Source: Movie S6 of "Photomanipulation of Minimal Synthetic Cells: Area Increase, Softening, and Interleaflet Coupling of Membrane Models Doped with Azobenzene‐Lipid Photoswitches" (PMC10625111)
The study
The authors make giant unilamellar vesicles (cell-sized lipid bilayer spheres, no living cells) from the ordinary lipid POPC mixed with azo-PC, a lipid whose azobenzene tail switches from trans to cis under UV (365 nm) and back under blue light. They study how light affects the membrane.

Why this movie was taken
It is one of a set comparing vesicles with different azo-PC fractions, each exposed to an AC electric field and then, with the field still on, to UV. This vesicle contains 50 mol% azo-PC. Single phase contrast view, no fluorescent dye; the vesicle holds sucrose with a little NaCl and sits in a mostly glucose solution, which gives the outline its contrast. Field 5 kV/m at 1 MHz; UV from a mercury lamp. 8 frames per second, 257 frames, printed clock 0.00 to 32.00 s. Labels at the top mark when the field and UV are on. No scale bar; initial vesicle radius about 15 µm.

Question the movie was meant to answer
How, if at all, do the shape and outline of this vesicle respond to the field and to the added UV, and over what time?

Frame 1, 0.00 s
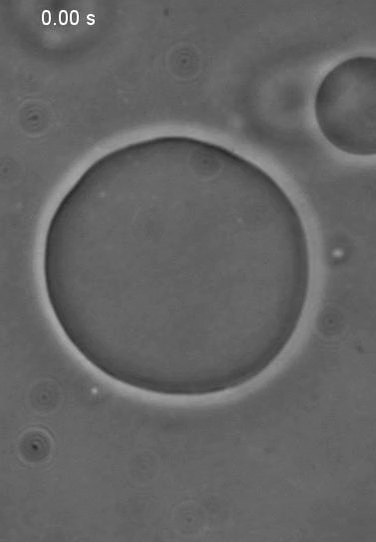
The vesicle is a closed POPC/azo-PC bilayer, a few nanometres thick, around a sucrose solution with a little salt. Water crosses this membrane slowly and the sugars hardly at all, so over seconds the enclosed volume should stay nearly fixed, and any shape change must draw on membrane area beyond what a sphere of that volume needs. Thermal motion normally hides such excess area in undulations.

At 1 MHz, a vesicle whose interior conducts better than its surroundings, as the salt inside should ensure here, is known to be stretched along the field. The field thus pulls undulations smooth and turns hidden area into measurable elongation. UV then bends the azobenzene tails from trans to cis, which in other work makes each azo-PC occupy more area and softens the bilayer. With half the lipids switchable, the effect could be large.

No field or UV label is on yet, so azo-PC is presumably mostly trans. The vesicle is nearly round but slack: its outline is gently uneven, with a flattened stretch at the upper left and low bulges beside it, where a tense membrane would hold a smooth circle. These are probably thermal undulations, though one frame cannot show them moving. The sharp, continuous rim and darker interior indicate an intact membrane retaining its sucrose.

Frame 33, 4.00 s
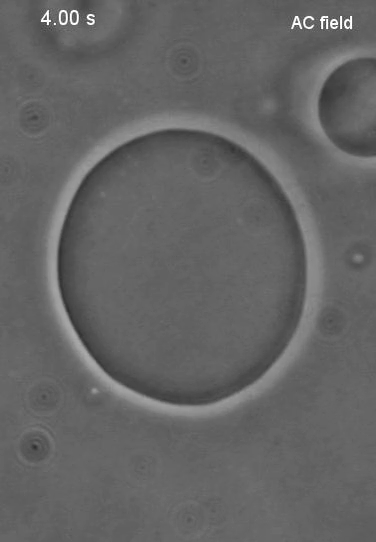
The field has begun stretching the vesicle. Before it came on, the flattened stretches and low corners of the outline moved to new places around the rim within fractions of a second, confirming that the earlier unevenness was thermal undulation of a slack membrane. The field label appears at 2.62 s, yet the vesicle stays slightly wider than tall until about 3.25 s. It then lengthens and narrows in every frame, its aspect ratio climbing from 0.97 to 1.11 by 4.00 s, presumably along the field axis, as expected for a more conductive interior.

Narrowing along with lengthening fits redistribution of a nearly fixed volume rather than swelling. Such a mild ellipsoid needs only a fraction of a percent more area than a sphere, which undulations can probably supply without stretching lipids apart. The lower-left flank is still flattened, so not all slack has been pulled out. So steady a rise over 0.75 s is not a passing fluctuation. In the companion azo-free vesicle elongation starts as the label appears, so the lag here probably means that the field came on late or gradually. UV is still off, so azo-PC switching is not needed to explain this.

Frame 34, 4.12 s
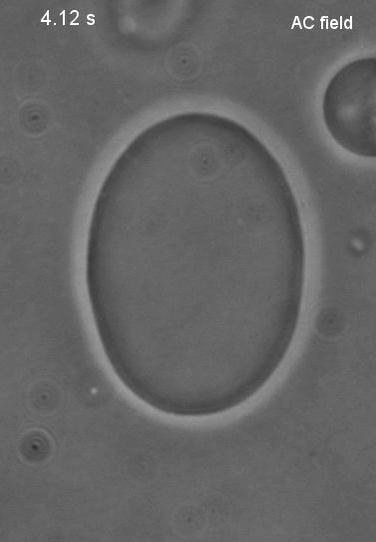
The vesicle is now a smooth prolate with an aspect ratio of about 1.4, up from 1.1, and its flattened lower-left flank has become a smooth curve, but the frames do not show how it got there. Within this one frame interval the vesicle also shifts sideways by about 1.5 µm, as far as its earlier drift would carry it in roughly 8 s. The neighbouring vesicle shifts the same way and unfocused material around both changes at once, while fixed marks stay put. Several seconds of recording are therefore probably missing, so the speed of this stretch cannot be read. In other work, azo-free vesicles took about 5–7 s to reach full deformation in a similar field (PMC6096984).

A 1.4 prolate shape needs roughly 2% more area than a sphere of equal volume, probably drawn mainly from undulations. The outline encloses about 3% less area than before, but a leak is unlikely because the rim is continuous and the contrast persists. Probably the dense, slack vesicle had sagged and is now deeper along the viewing axis, though a focus change could contribute. UV remains off, so this is the response of mostly trans azo-PC.

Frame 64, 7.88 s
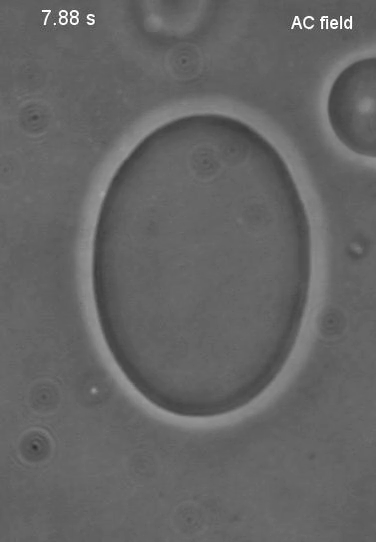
The vesicle holds a steady shape under the field: its aspect ratio stays near 1.4 from 4.12 to 7.88 s, with length and width changing by less than about 1%. Elongation is therefore already complete when the record resumes at 4.12 s, and what follows is a balance in which field stress is probably offset by membrane tension, which rises as undulations are pulled out. How long the stretch took is unknown, because it falls in the probable recording gap. The absence of further creep argues against continued membrane stretching or measurable volume loss, and the unchanged contrast between interior and surroundings gives no sign of poration.

The membrane is not fully taut. Shallow flattened stretches and blunt corners still appear on the upper flanks and shift from moment to moment. Some hidden area remains that this field does not extract. With UV still off, this plateau is the baseline for judging azo-PC switching.

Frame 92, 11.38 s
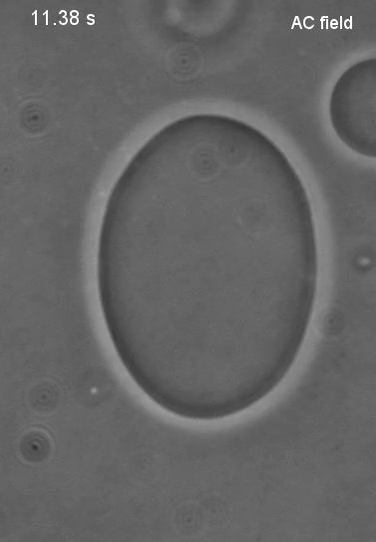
The vesicle holds its field-driven balance without further elongation. Its aspect ratio is still near 1.4 at 11.38 s, and its length and width match those at 7.88 s to within about 1%. Over 3.5 s more, the mostly trans bilayer shows no measurable creep and no sign of losing its contents, which strengthens the plateau as the pre-UV baseline. The whole vesicle drifts slightly sideways, as does a nearby free particle, so this is probably fluid flow rather than deformation.

Undulations persist within this steady shape. Near 10.75 s the left side forms a blunt corner with straighter flanks below it, and by 11.38 s that lower flank is rounded again. Such reversible bending implies low membrane tension. A rough estimate of the field stress times the vesicle radius gives only about 10⁻⁷ N/m, probably far too little to stretch the lipids apart. UV remains off, so these fluctuations need no azo-PC switching.

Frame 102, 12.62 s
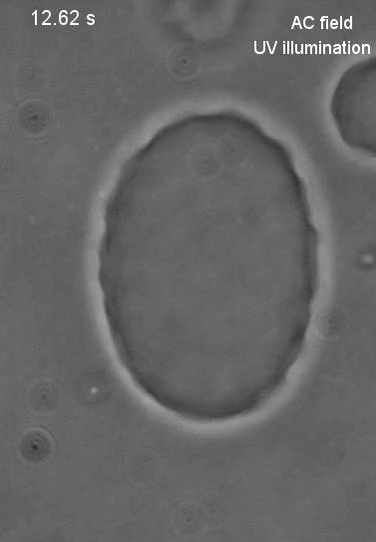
UV has switched the membrane from a smooth, stretched shell to a crumpled one, within a single frame interval of about 0.12 s. At 12.50 s the outline still shows only broad, gentle undulations. By 12.62 s, with the UV label newly on, the whole rim carries bumps and dents roughly a few micrometres apart. The neighbouring vesicle becomes angular too, which points to the light rather than a local defect. The companion azo-free vesicle keeps its shape under UV, which makes heating or the light itself an unlikely cause.

Azo-PC is probably switching to cis and taking more area around a nearly fixed volume. This releases tension and leaves the bilayer with area it must fold away. Softening of the bilayer would amplify the ripples, and unequal expansion of the two leaflets could add to them.

Overall elongation has hardly followed: the aspect ratio rises only from about 1.38 to 1.41, with length up about 3%, part of it the bumps themselves. Short ripples need little fluid movement, so new area probably buckles locally before the field can pull it into elongation. The closed rim and retained contrast give no sign of rupture.

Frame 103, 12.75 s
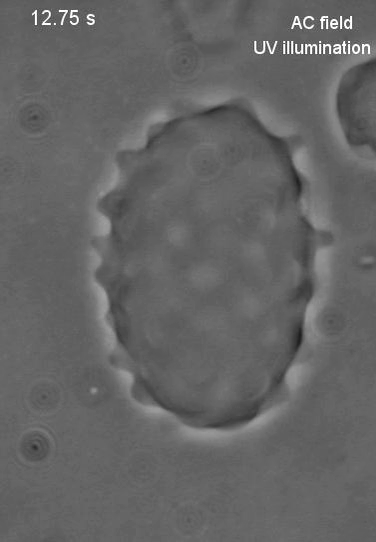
The UV-driven excess area now outruns what the field can smooth, and the ripples of 12.62 s grow in one frame interval into rounded outward knobs. Along the flanks these stand about 1–2 µm proud and a few micrometres apart, with dents between them. Pale patches across the vesicle's face suggest that the same buckling covers the whole membrane. The neighbouring vesicle also develops a notch and an uneven surface.

The vesicle body has meanwhile begun to lengthen, by roughly 5%, so the field is starting to pull some new area into elongation while most of the visible excess still sits in knobs. The bottom pole stays comparatively smooth, perhaps because field stress pulls hardest near the poles.

The mainly outward direction suggests that the bilayer briefly prefers outward curvature; excess area with softening alone would not obviously choose a side. The outer leaflet may gain more area than the inner, but the different solutions on the two sides could also set the direction. In vesicles of the same lipids with salt outside instead, UV-gained area goes into inward tubes (PMC11187966). The knobs remain joined to a continuous rim, with contents apparently retained.

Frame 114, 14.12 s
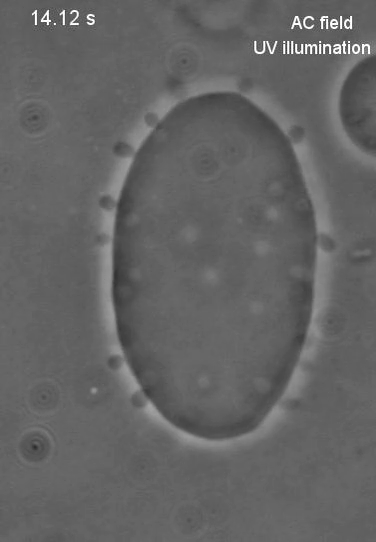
The UV-expanded membrane sorts its excess area into two stores: small round buds and a longer, smooth body. By 13.00 s the knobs have become separate-looking spheres roughly 2 µm across, many at the sites where they arose, and the patches on the face have sharpened into spots that are probably more buds seen end-on. The buds keep their places beside the rim through 14.12 s, so narrow, unresolved necks probably tether them. Weaker ripples flatten between them.

As the body smooths, its aspect ratio rises to about 1.7, mostly by 13.50 s, then nearly levels off, suggesting that azo-PC switching is near its photostationary balance. That elongation needs only about 3% more area than the 1.4 shape. Some twenty 2 µm buds would hold roughly 9%, for under 1% of the volume.

The lasting buds weaken my idea of a merely brief leaflet imbalance: outward curvature probably persists, or closed necks trap the buds. The neighbour also smooths.

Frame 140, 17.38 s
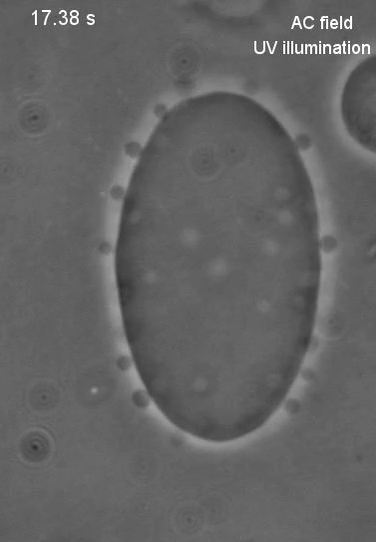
The UV-switched membrane has settled into a new steady state, with its extra area still split between body and buds. From 14.12 to 17.38 s the aspect ratio stays near 1.7 and length and width change by about 1% or less, which strengthens the idea that azo-PC has reached its photostationary balance. Passing corners on the right side round out again, so the body still undulates.

The buds neither visibly grow nor sink back. They follow the body as it drifts slightly sideways, and two on the left flank slide about 2 µm apart along the rim. This favours thin tethers on a fluid bilayer, although free 2 µm spheres would also wander only a micrometre or so. Their dark interiors match the body, as expected if they enclose its sucrose.

Over these 3 s the field draws in none of the clearly visible buds. A preferred outward curvature, or closed necks, probably holds their area against its weak pull, but so short a plateau does not show that the buds are permanent.

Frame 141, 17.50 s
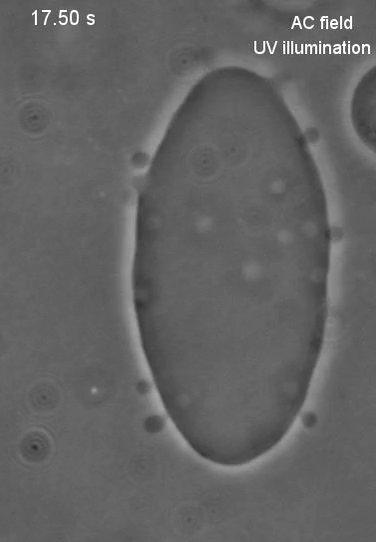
The vesicle has moved from its plateau to a longer shape with fewer buds, but the change itself was probably not recorded. In one frame interval it lengthens by about 14% and narrows by about 4%, taking the aspect ratio from 1.7 to about 2.0. At the same instant the whole vesicle shifts sideways by about 1.5 µm, the neighbouring vesicle shifts the same way, and the buds and face spots take up a new arrangement, while fixed marks stay in place. All these together point to a break in the recording. The earlier drift would need roughly 9 s to cover that distance, so several seconds are probably missing and no sudden stretch need be inferred.

The longer body needs roughly 3% more area at fixed volume, and the buds are the likely source: about seven stand clear beside the rim, against a dozen or so before, and the face has fewer spots. Reabsorbing seven 2 µm buds would supply about 3%, though some may simply have left focus. The remaining lower-left pair lies nearer the pole, as expected if buds are tethered to the stretching body. Rim and contrast remain intact, so membrane was redistributed without visible loss of contents.

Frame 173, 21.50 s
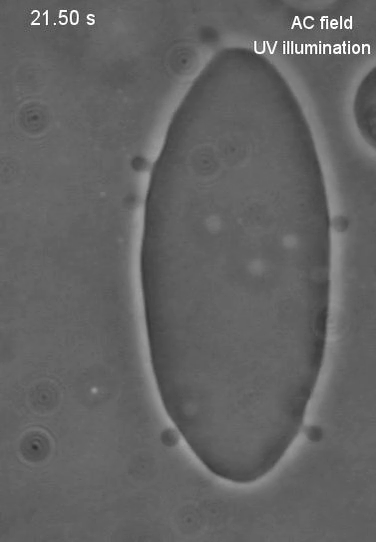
The vesicle is turning buds back into body, one at a time, and the field stretches it gradually as they go. From 17.50 to 21.50 s it lengthens by about 9% and narrows by about 4%, raising the aspect ratio from 2.0 to 2.3 at nearly unchanged volume.

A bud on the upper right flank broadens into the rim at 19.75 s and is gone by 20.12 s, leaving a brief corner in the outline near its site. A spot on the face is gone by 20.88 s, and the smaller lower-left bud has vanished by 21.25 s, with the rim kinked at its site. This favours reabsorption through opening necks over loss of focus. The staggered timing suggests that each neck has its own barrier, perhaps easing as leaflet areas rebalance.

The stretch needs about 3% more body area. These three buds supply roughly half; unseen buds or continued azo-PC switching could provide the rest. The 14.12–17.38 s plateau was therefore not final. At this pace, about 0.07 in aspect ratio per second, the step seen at 17.50 s would have taken some 5 s, which fits missing recording rather than a sudden stretch.

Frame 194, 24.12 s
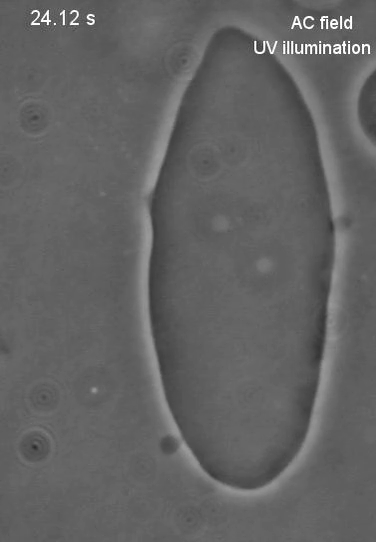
The stretching vesicle now visibly opens its buds and takes their membrane back. The lower-right bud sits on a drawn-out cone of rim at 22.38 s, joins the body through a broad neck by 23.25 s, is only a blunt corner at 23.75 s and is smoothed away by 24.12 s. The bud near the top pole merges similarly, leaving the pole off-axis and tapered. The upper-left flank bud has gone by 22.75 s, with a corner at its site, and two face spots also vanish. The rim now kinks toward the fainter left bud, probably the next to merge. This strongly supports reabsorption over detachment or loss of focus.

The aspect ratio rises from 2.3 to about 2.5, mostly after 23.25 s as the pole bud joins. That needs roughly 2% more body area, about what five 2 µm buds supply, so further azo-PC expansion need not be invoked. Leaflet rebalancing, perhaps through lipid flip-flop, may be weakening the outward curvature that held the necks narrow, but that is a guess.

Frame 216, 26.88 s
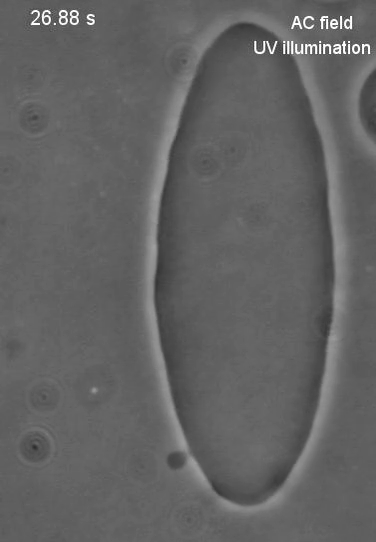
The vesicle has now taken back nearly all of its bud membrane, and with the field on the UV-gained area appears chiefly as length. The left bud merges by 24.62 s, where the kinked rim had suggested. The right-flank bud sinks to a small bump by 25.00 s and is gone by 25.50 s. The face spots vanish separately, by 26.00 and 26.88 s, which favours individual mergers over a shared focus change. In the companion 50 mol% vesicle under UV alone, outward buds also merge back within about 10 s, so the field need not be what opens the necks; it may only set the direction in which the recovered area goes.

The aspect ratio rises from about 2.5 to 2.7, mostly after 25.00 s. That needs about 2% more body area, close to what four 2 µm buds supply. The body now has roughly 13% more area than before UV, close to the 12% estimated for elongation plus buds at 14.12 s. Azo-PC therefore probably expanded the membrane early, and later stretching mainly redistributed that area.

One bud persists, moving poleward with the lower-left flank, so its neck probably still holds. Shifting shallow dents show that the membrane remains slack.

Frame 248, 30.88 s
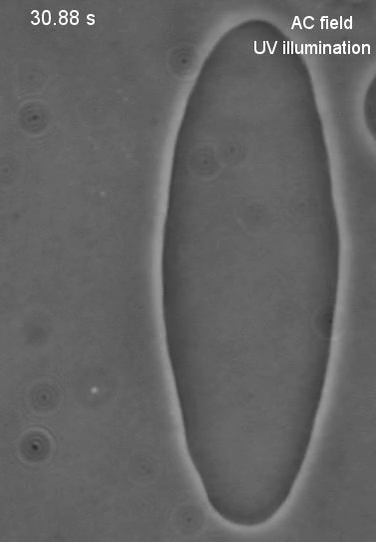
The vesicle takes back its last visible bud, completing the return of bud membrane to the elongated body. The lower-left bud stands beside the rim at 27.50 s, is drawn toward it on a faint stalk from about 27.88 s, opens through a wide neck by 29.00–29.25 s, becomes a broad bump at 29.50 s and has gone by 30.25 s. The flank near its site remains slightly concave at 30.88 s, so the membrane there is still slack.

The aspect ratio rises from about 2.7 to nearly 2.9, mainly through a 5% gain in length. That needs roughly 1.5–2% more area, but this bud supplies only about half a percent, and lengthening is already under way by 28.25 s, while the neck is only starting to open. Undulations or unseen buds probably provided some of the rest; slow further azo-PC expansion is possible.

Body area is now about 15% above the pre-UV shape, so my bud-based 12% was probably a little low. The rim and contrast remain intact.

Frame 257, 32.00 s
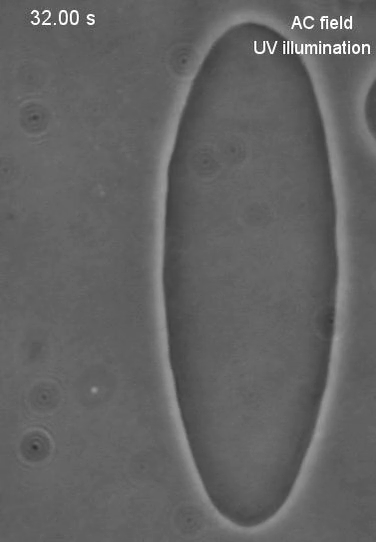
The vesicle ends the movie holding its long shape: from 30.88 to 32.00 s its aspect ratio stays near 2.9, with length and width changing by only about 1%. No bud remains visible at the rim to feed further elongation. A second of steadiness does not prove a final balance, since an earlier 3 s plateau gave way.

The bilayer is still slack and flexible. The concave stretch near the last bud's site straightens, so it was not a lasting mark of that merger, while a blunt corner comes and goes on the upper left flank and shallow bends shift along the right. The field therefore still leaves some area in undulations.

Overall, the field alone took the vesicle to 1.4, at a speed hidden by the break at 4.12 s. UV crumpled it within about 0.12 s, but the full elongation took some 18 s on the clock, and longer in reality if the break at 17.50 s also hides time; bud reabsorption probably paced it. Body area ends about 15% above the pre-UV shape at fixed volume, or 18–19% read directly from the outline. Other work on the same mixture found 18 ± 2% (PMC11187966). Some of the gain may be undulation area hidden before UV.

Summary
The vesicle is a slack POPC/azo-PC bilayer around a nearly fixed volume, so excess membrane area limits how far the field can stretch it. Before the field, thermal undulations held that excess. The field label appears at 2.62 s; the aspect ratio climbs steadily from 0.97 at 3.25 s to 1.11 at 4.00 s, and is 1.4 when the record resumes after a probable break at 4.12 s. It stays there until UV. UV crumples the whole rim in the first frame with its label (12.62 s), probably as azo-PC switches to cis and the membrane gains area faster than the field can draw it out. The excess gathers into outward buds about 2 µm across while the body lengthens to 1.7 (about 13.5–17.38 s). After a second probable break at 17.50 s the body is at 2.0 with fewer buds. It then takes back buds one by one, reaching 2.5 at 24.12 s and nearly 2.9 at 30.88 s. The last visible bud has gone by 30.25 s. The shape holds to 32.00 s, with an intact rim and retained contrast.

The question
The movie answers clearly for shape. The field alone makes a smooth, stable ellipsoid (11.38 s). Added UV roughens the outline within about 0.12 s (12.62–12.75 s), produces buds (14.12 s), and leads over about 18 s of clock time to a long, mostly smooth ellipsoid (24.12 and 32.00 s).

It answers only partly for timing, cause and amount. At 4.12 and 17.50 s the vesicle, its neighbour and unfocused material all jump at once while fixed marks do not, so several seconds are probably missing each time. The field's stretching speed is unknown and the 18 s is probably an underestimate. This movie has no control, but companion movies help: an azo-free vesicle ignores UV, a 10 mol% vesicle stretches smoothly under UV within about 1 s (1.09 to 1.4), and another 10 mol% vesicle relaxes under blue light. These support azo-PC switching as the cause. The body-area gain is about 15% if volume is fixed, or 18–19% directly from the outlines, because depth is unmeasured; other work on this mixture found 18 ± 2% (PMC11187966).

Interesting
1. The buds point outward and enclose dark, sucrose-like contents. UV may expand the outer leaflet more, or the different solutions may set the curvature; with salt outside, the same lipids send UV-gained area inward (PMC11187966). The direction is clear, the cause a guess. Test by swapping or matching the sugars and salt and varying UV intensity.

2. Buds merge back one at a time, at least two through a visibly widening neck (23.25 and 29.25 s). A companion 50 mol% vesicle under UV alone also buds outward and resorbs its buds within about 10 s, so the field is not required. Each neck may have its own barrier, lowered as lipids rebalance between leaflets. I am fairly sure of reabsorption, unsure of the trigger. Test with dyed membranes: photobleach buds to check neck continuity, and measure bud lifetimes against field strength and lipid flip-flop rate.

3. The bilayer still undulates at an aspect ratio near 2.9, so tension probably remains low and some area hidden. I am fairly confident of the slack. Test by stepping up the field after UV, analysing fluctuations for tension and bending rigidity, and measuring area by micropipette.

